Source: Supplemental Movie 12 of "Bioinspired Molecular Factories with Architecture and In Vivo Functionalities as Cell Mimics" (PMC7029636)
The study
The authors make cell-sized vesicles that bud from the plasma membrane of human HepG2 liver carcinoma cells and carry the donor cell's membrane and cytoplasm. They equip them with extra cargo (dyes, proteins, polymers, nanoscale compartments) and test them in culture and in living zebrafish embryos.

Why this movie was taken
It is part of the tests in living zebrafish embryos, concerning injected vesicles and the blood circulation. The vesicles (isolated at about 2 to 20 µm across) carry water-soluble red fluorescent protein (RFP) in their cavity, and their membrane is supplemented with cholesterol-PEG5000, apparently without a fluorescent label. Red is RFP. The grey image appears to be transmitted light showing embryo tissue; no green vessel marker is listed for this movie. Single panel, confocal microscope. Scale bar 30 µm. The frame interval, time after injection and embryo age are not given for this movie.

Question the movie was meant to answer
Where is the red signal in the embryo, what shape does it have, and does it stay in place or change position over time?

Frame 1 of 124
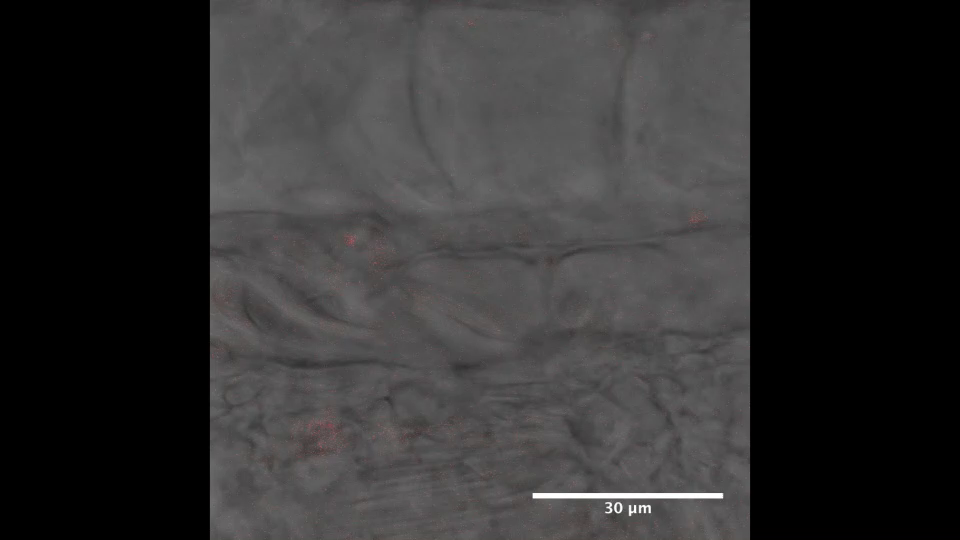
This is the trunk or tail of a living zebrafish embryo, where injected vesicles would share the circulation with blood cells. Large compartments about 30 µm long, separated by thin walls, are probably the vacuolated cells of the notochord, the embryo's stiff axial rod. The band just beneath them is likely the main axial artery. The irregular, cell-rich tissue below it holds fine, nearly parallel streaks, probably blood cells smeared by moving during the scan, so it likely includes the vein. In zebrafish embryos the heartbeat drives blood tailward through the artery and back through the vein, where scavenger endothelial cells and macrophages can capture circulating nanoparticles (PMC9665412).

The vesicles carry RFP in their cavity, and cholesterol-PEG in the membrane is probably meant to reduce adhesion and uptake. The movie tests whether they travel with the blood or lodge in tissue.

At this moment RFP-channel signal is sparse and faint: small puncta about 2 µm wide lie near the notochord's lower border, and a more diffuse patch about 8 µm across sits in the tissue below the presumed artery. No sharply outlined round vesicle is evident. The patches could be vesicles out of focus or moving during the scan, captured material, released RFP or autofluorescence. Oblique, elongated profiles in the band may be blood cells distorted by moving during the scan, but one frame cannot establish flow.

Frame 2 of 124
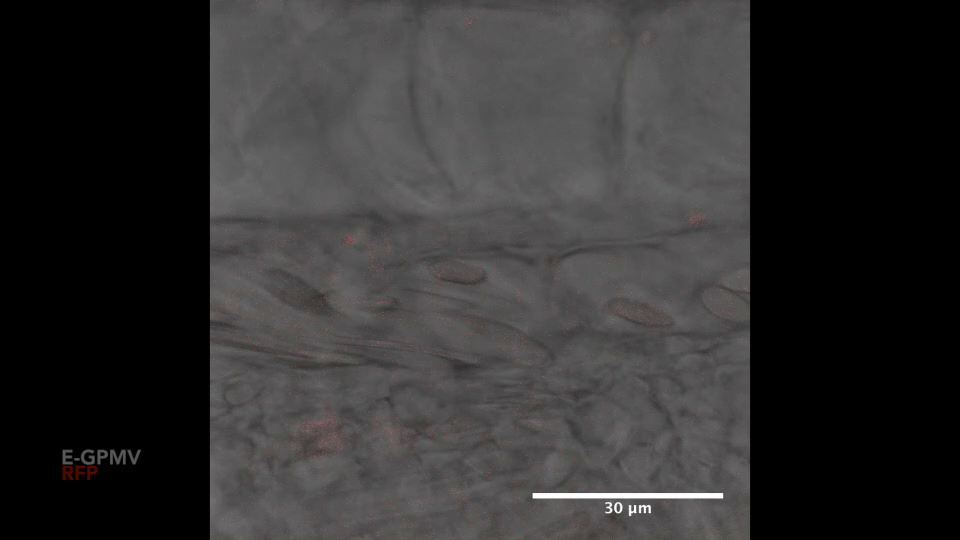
Blood is flowing through the band beneath the notochord. Its contents have been replaced since the previous frame, while the notochord walls and most outlines in the tissue below have held still. Smooth ovals about 9–10 µm long and 3–4 µm wide now lie in the lumen, fitting zebrafish erythrocytes, which are nucleated and flattened. Other profiles are drawn out into long slanted streaks, probably cells moving during the line-by-line scan. This strengthens the reading of the band as a perfused vessel, but flow direction cannot be read because no cell can be matched between frames. The fine streaks deep in the tissue below have changed too, so blood probably moves through a second, venous channel there.

The brighter RFP-channel deposits behave differently: the puncta along the notochord–vessel border and the diffuse patch in the tissue below keep their positions. They are therefore not riding freely in the bloodstream over this interval, and could be adherent or captured vesicle material, or autofluorescence. Faint speckle also overlies several blood cells, but their oval shape argues against round vesicles; weak autofluorescence or RFP associated with the cells could explain it.

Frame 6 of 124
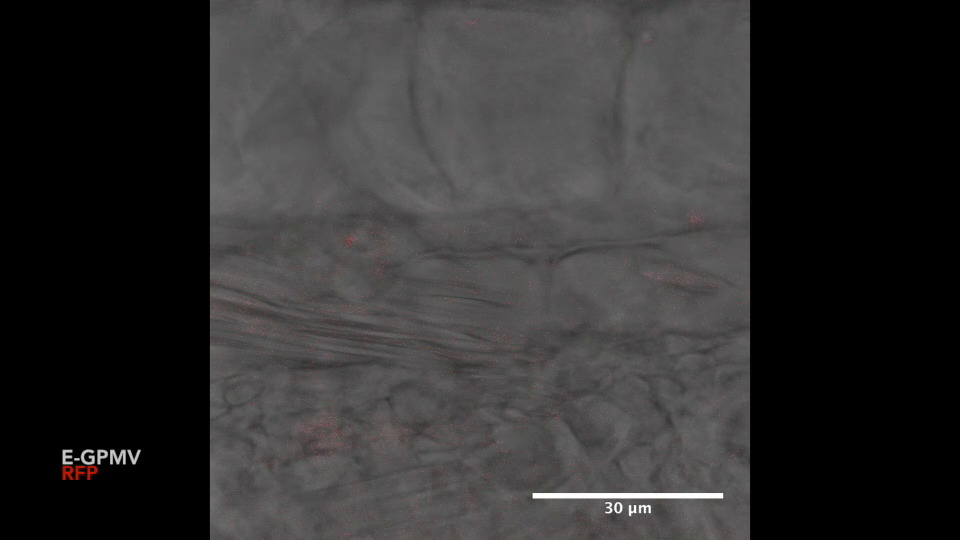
Blood has swept the lumen clear and refilled it again. The smooth ovals are gone. Upstream or downstream of the thin vertical partition, the band now holds a sheaf of shallow, nearly parallel streaks tens of µm long, and beyond it lies one spindle-shaped profile about 13 µm long. These are probably erythrocytes smeared by the scan while moving faster than the compact ovals seen before, as pulsatile arterial flow would produce. Their shared slant suggests one common direction, but which way depends on the unknown scan direction. The change comes in a single step because the movie repeats one scan until then, so the blood did not pause.

The brighter RFP-channel deposits along the notochord–vessel border and in the tissue below stay put through this turnover, strengthening the case that they are held outside the stream or stuck to its wall. Fainter spots near the notochord cell walls also persist. The notochord is normally avascular, so autofluorescence remains a serious alternative. The faint speckle over the spindle shows that weak signal also travels with blood cells; no round vesicle is recognisable.

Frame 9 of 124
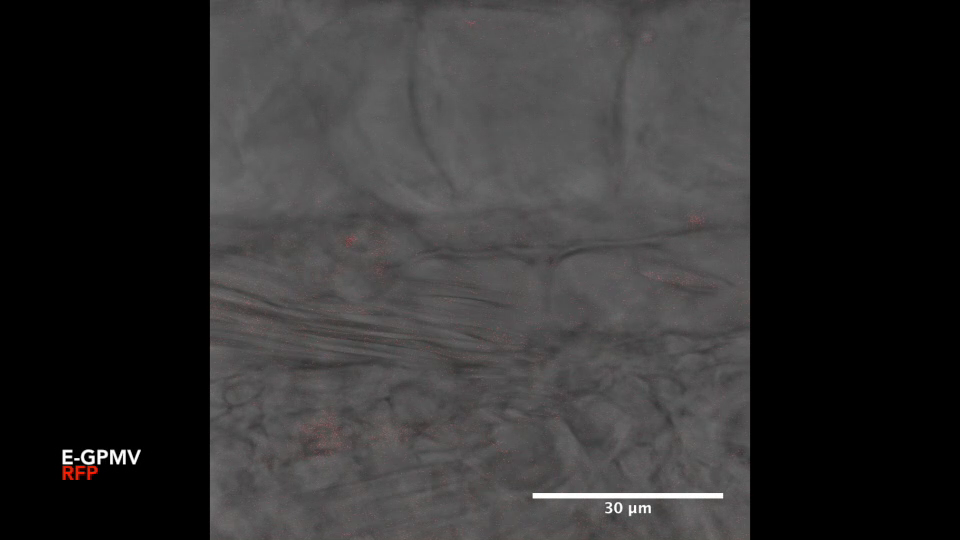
The system shows no new behaviour here. The blood cells in the vessel keep exactly the same streaks and spindle profile, down to the weak RFP-channel speckle over them. Flowing erythrocytes could not hold such a pattern across separate scans, so this is the same scan repeated rather than a pause in circulation or a cell stuck to the vessel wall.

It follows that the unchanged RFP-channel deposits along the notochord–vessel border and in the tissue below add nothing to the case for retention. That case still rests on their having held position while the blood cells around them were replaced. Whether they are captured vesicle material or autofluorescence remains open.

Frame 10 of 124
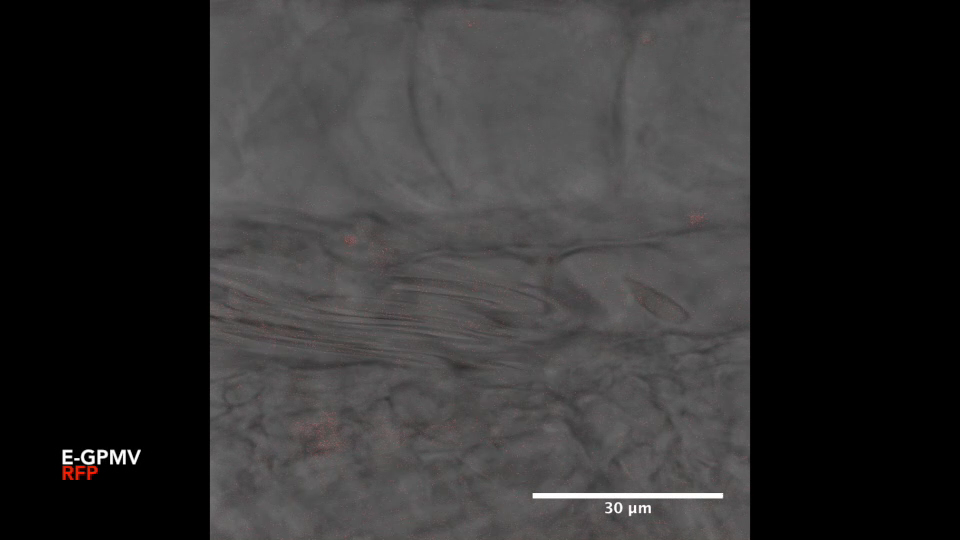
Blood is moving again with the first new scan since the repeats. The long shallow streaks have rearranged and now reach close to the partition, where one ends in a rounded tip. Beyond it, the earlier spindle is replaced by a darker, steeper profile about 11 µm long and 3 µm wide, probably an erythrocyte seen nearly edge-on. It could be the same cell displaced or a new arrival, so direction remains unreadable.

Below the vessel, some pale, angular profiles have also vanished or changed while neighbouring outlines stay exactly in register. Cells are therefore probably moving through venous spaces there; a shift in focus would have altered the neighbours as well.

The main RFP-channel deposits keep their places through this genuine turnover, which does add to the evidence for retention. The speckle over the new blood cell is weaker than over the last spindle, and no round RFP-filled vesicle is recognisable in the stream.

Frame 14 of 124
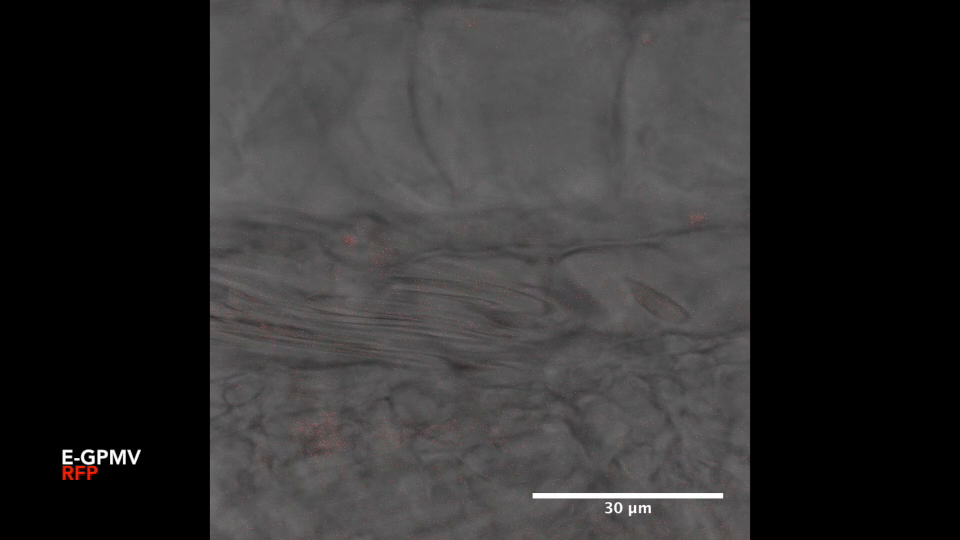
The circulation shows nothing new here: the blood cells keep the same long streaks and the same steep, dark profile beyond the partition. Cells in moving blood could not hold this arrangement through successive scans, so this is again one scan repeated, not stalled flow or an arrested erythrocyte. The pale outlines in the tissue below the vessel are also unchanged, so this moment adds nothing on cells passing through venous spaces there.

The RFP-channel deposits along the notochord–vessel border and in the tissue below therefore gain no further support as retained material. That evidence still comes from the distinct scans seen so far, in which they kept their places while the blood cells changed. Staying in place fits vesicle material that is captured or adherent, but it fits autofluorescent tissue equally well.

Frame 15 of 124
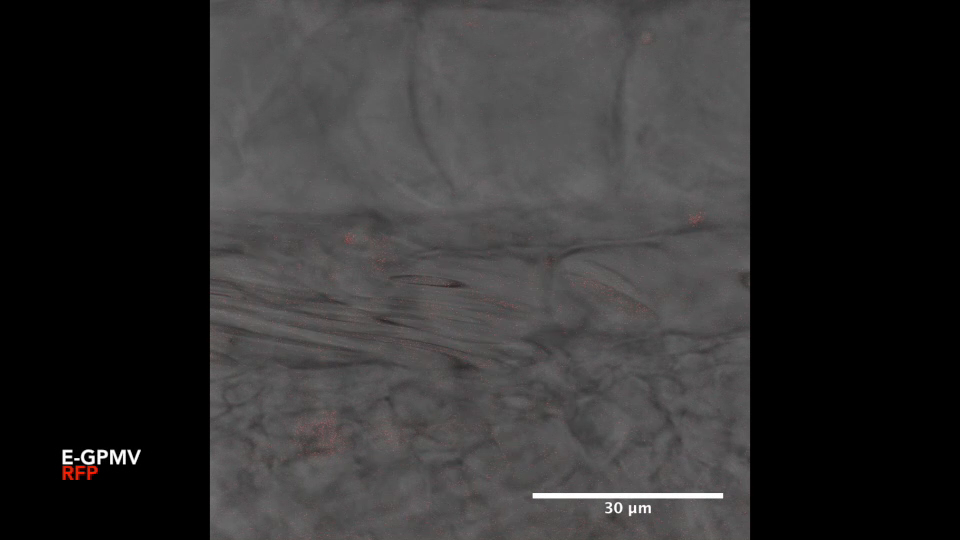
Blood has moved on, and this new scan shows a different set of cells in the vessel. The steep, dark profile beyond the partition is gone. A paler, slanted one about 15 µm long lies closer to the partition, while a slender, dark-edged profile about 12 µm long now sits near the vessel's upper wall. Both are probably erythrocytes, seen at different tilts or stretched by moving during the scan; none can be matched to an earlier cell, so direction stays unreadable.

Weak RFP-channel speckle again lies along several of these new profiles, so it travels with the blood cells. This fits cell autofluorescence or RFP associated with them better than intact round vesicles, none of which is recognisable.

The brighter deposits along the notochord–vessel border and in the tissue below hold position through another real turnover, adding to the evidence that they are retained, though not to their identity. Some outlines in that tissue changed too while their neighbours did not, again probably cells passing through venous spaces.

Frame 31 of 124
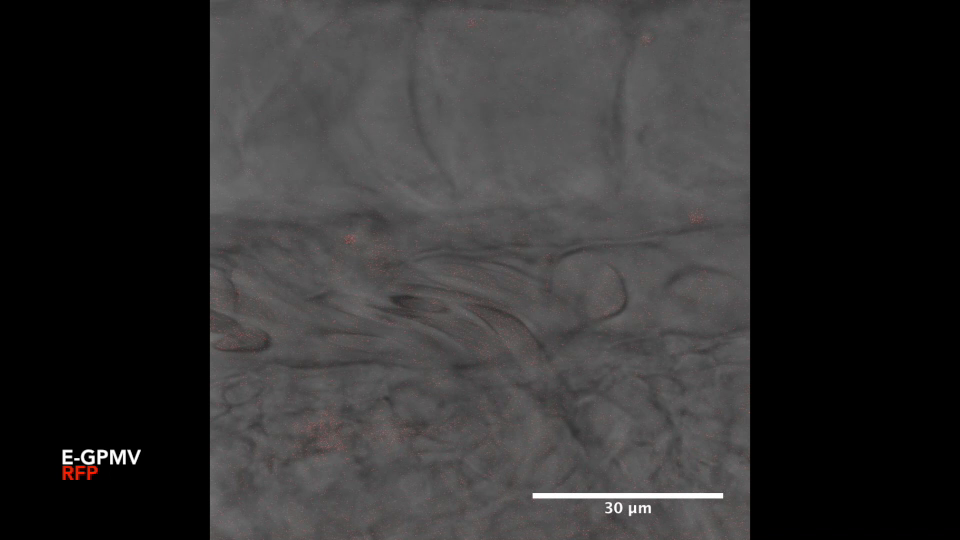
Blood keeps passing through the vessel, and its path now seems to bend. Across several genuinely new scans, the shallow, nearly straight streaks give way to curved profiles that arch down toward the tissue below, just before the partition. Erythrocytes are probably being steered around a turn or into a connecting channel, perhaps where artery joins vein, although scan distortion of moving cells could exaggerate the curve and flow direction remains unreadable.

Some cells are also less smeared: a blunt oval about 9 µm long lies at the far end of the streaked segment, and a D-shaped profile about 9 µm tall lies beyond the partition. They were probably moving more slowly, as between heartbeats or in a side space. The D-shaped body is within vesicle size, but its RFP-channel speckle is as weak as that over the erythrocytes, so it is more likely a blood cell.

The brighter deposits hold their places through these turnovers, strengthening retention but not their identity.

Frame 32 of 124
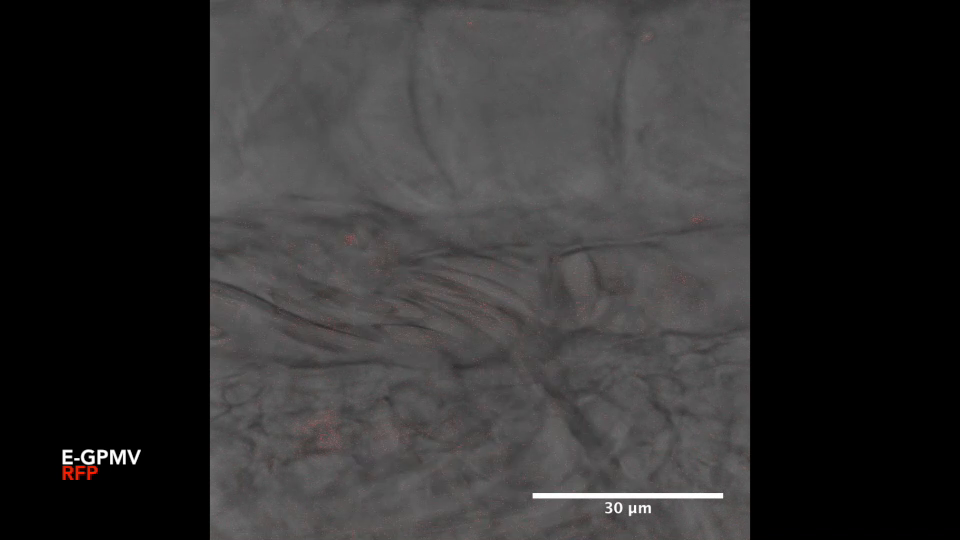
Blood is still being carried around the bend, with a new set of cells on nearly the same path. Fresh streaks again arch down just before the partition, although the blunt oval and the cells of the last scan are gone. They line up with an oblique dark band, now more distinct, that runs about 15 µm into the tissue below. A curve recurring at one place with different cells favours a real turn or connecting channel over scan distortion alone. The band could be the channel's wall or cells inside it, and flow direction remains unreadable.

Beyond the partition, the D-shaped body has given way to a narrower, upright profile about 8 µm tall. It was therefore not lodged there in a fixed pose: an erythrocyte probably tumbled or was replaced.

The RFP-channel deposits along the notochord–vessel border and in the tissue below hold position again, the lower patch looking slightly more compact, within scan-to-scan noise. Still no round RFP-filled vesicle is recognisable in the stream.

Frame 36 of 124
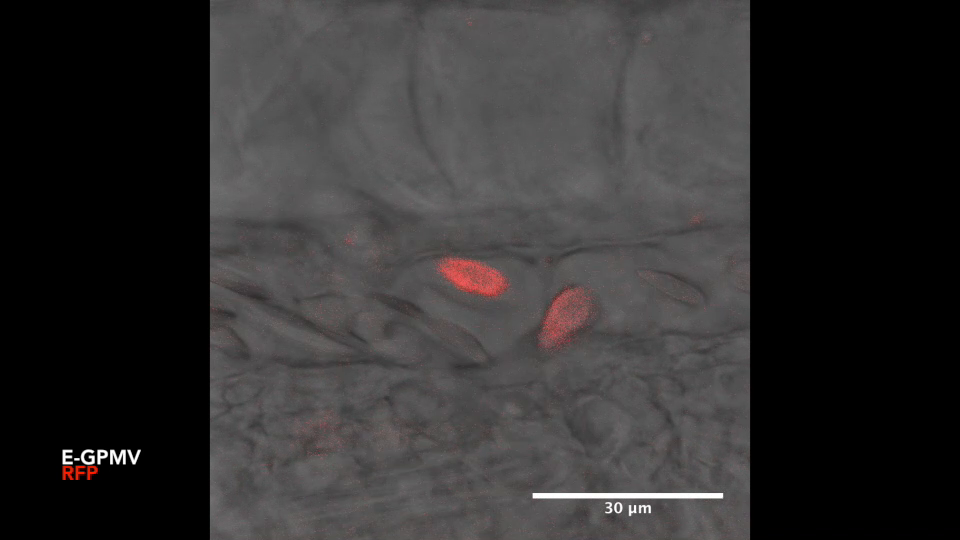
Two strongly RFP-filled bodies have entered the vessel, the first convincing candidates for vesicles in the circulation. Each is about 10–13 µm long and 5–7 µm wide, and both appear in a single new scan where none lay before, so blood probably carried them in. One is a smooth oval; the other, roughly half as bright, tapers at its lower end. Signal throughout their interior fits RFP held in the cavity. Round vesicles could look oval through flow shear or motion during the scan, but erythrocyte-like outlines leave RFP-loaded blood cells possible. Autofluorescence is unlikely, since nearby erythrocytes are more than tenfold weaker. The dimmer body may hold less RFP or lie partly out of focus.

Erythrocytes in this vessel are now compact spindles rather than long streaks, so flow here has probably slowed, although long streaks in the deeper tissue show cells still moving fast there in the same scan. The oblique dark band below has vanished, so it was probably passing cells rather than a fixed wall. The dimmer body lies at the mouth of the bend, beneath the partition's still visible upper end, so that partition does not seal the lumen.

The older, fainter deposits remain in place; whether the new bodies travel or lodge needs another new scan.

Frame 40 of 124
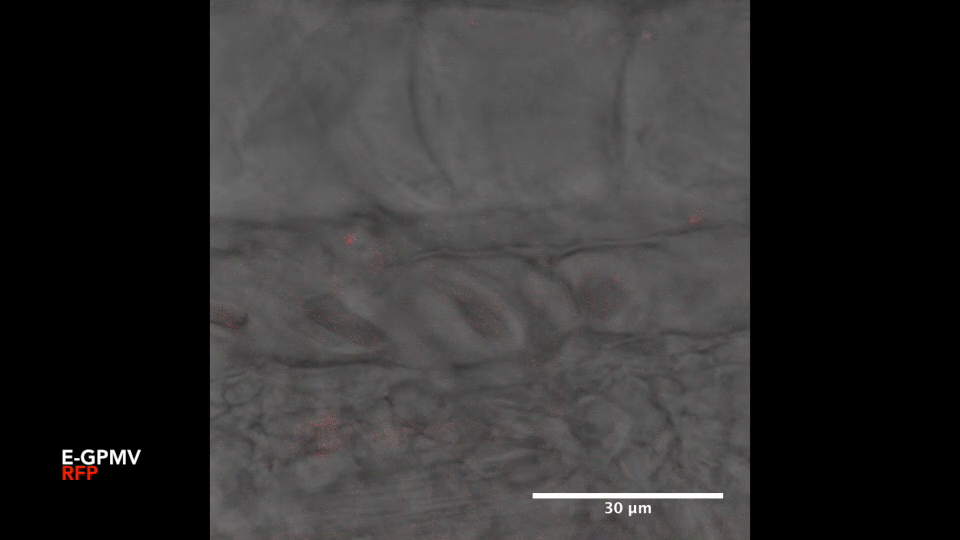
Blood has carried both RFP-filled bodies out of view, so neither had lodged in this vessel. They vanish together in the first new scan, with no bright remnant on the wall and no rise in diffuse lumen signal that would suggest bursting. Slipping out of the focal plane is possible, but the erythrocytes around them were replaced too, so transport in the stream is the simpler explanation. Their identity as vesicles rather than RFP-loaded blood cells stays open, and one sighting gives neither speed nor direction.

The lumen now holds blurred, slanted profiles: a dark core about 10 µm long inside a pale oval halo, a longer one beside it, and a rounder one beyond the partition. These are probably erythrocytes out of focus or tilted, and all show only faint RFP-channel speckle, far below the departed bodies.

The weaker deposits along the notochord–vessel border and in the tissue below remain, so the movie shows two behaviours: bright bodies that pass through and faint signal that stays.

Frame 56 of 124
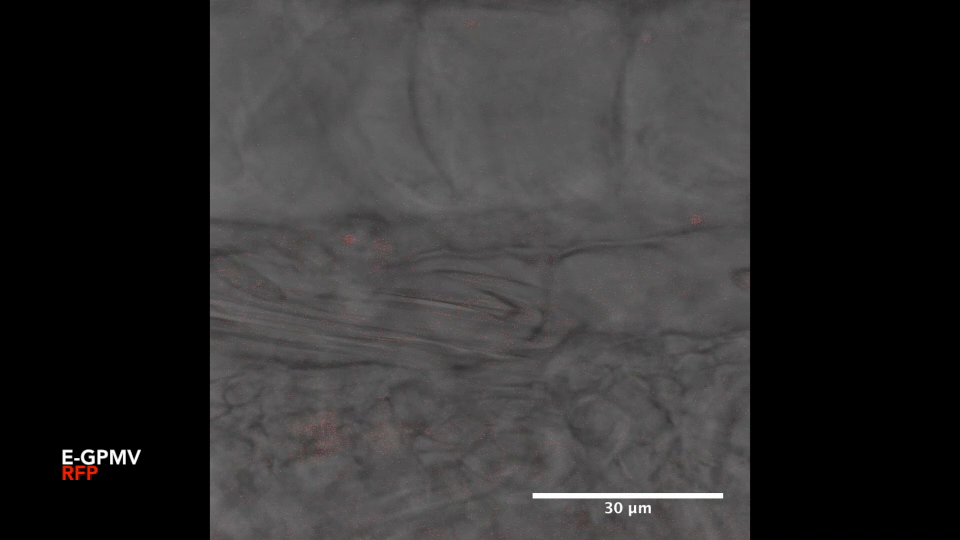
Blood flow has probably sped up again, as expected from a pulsing heart. Over three new scans, the compact, blurred erythrocytes first gave way to slanted spindles, then to nearly parallel streaks tens of µm long. These streaks again end in a hooked curve at the reappearing partition. Beyond it, an oval cell about 8–9 µm long came and went, leaving that segment nearly clear except for one small profile at its far end. The main stream therefore probably turns or leaves the focal plane here, with only occasional cells entering the far segment.

Short streaks also kept changing in the tissue just below the bend while fixed outlines around them stayed in place. This favours blood passing down from the bend into deeper venous spaces and argues against a shift in focus.

No strongly RFP-filled body returned, so these bodies are rare passers-by in this sampling. The faint deposits at the notochord–vessel border and in the tissue below stay fixed through every turnover, consistent with retained material or autofluorescence.

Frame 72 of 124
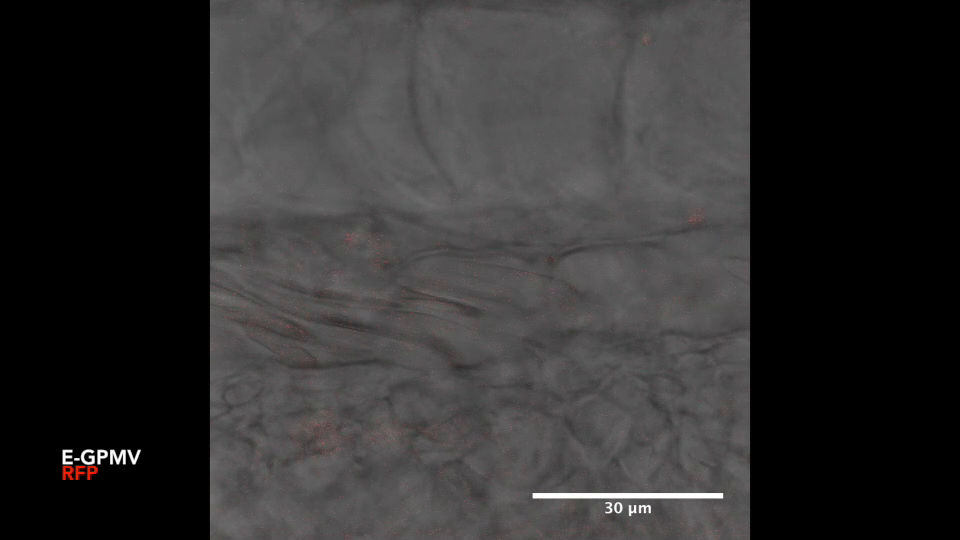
Blood keeps renewing the vessel's contents, and cells enter the segment beyond the bend more often than its near-empty look suggested. Of four new scans, the first shows several erythrocyte-like profiles spread across the partition site and into the far segment. A later one shows a folded, dark-rimmed body about 14 µm long there, probably a tilted or deformed erythrocyte or two overlapping; it is gone now. That segment is therefore more than a rarely entered side space. The partition's upper end stays sharp in every scan while its lower part is masked by passing cells. It is probably an endothelial fold or pillar across the lumen; such pillars are known in the caudal part of the zebrafish artery, near its loop to the vein (PMC10706262).

In the main stream, the long streaks have given way to slanted profiles, some about 12 µm long, so local flow may have slowed again; direction remains unreadable.

A weak RFP-channel spot about 1–2 µm wide appeared on the edge of a blood-cell profile in the far segment in one scan and vanished by the next, too small and faint to call a vesicle. No bright RFP-filled body has returned. The deposits at the notochord–vessel border and in the tissue below stay put, the former varying slightly in brightness from scan to scan.

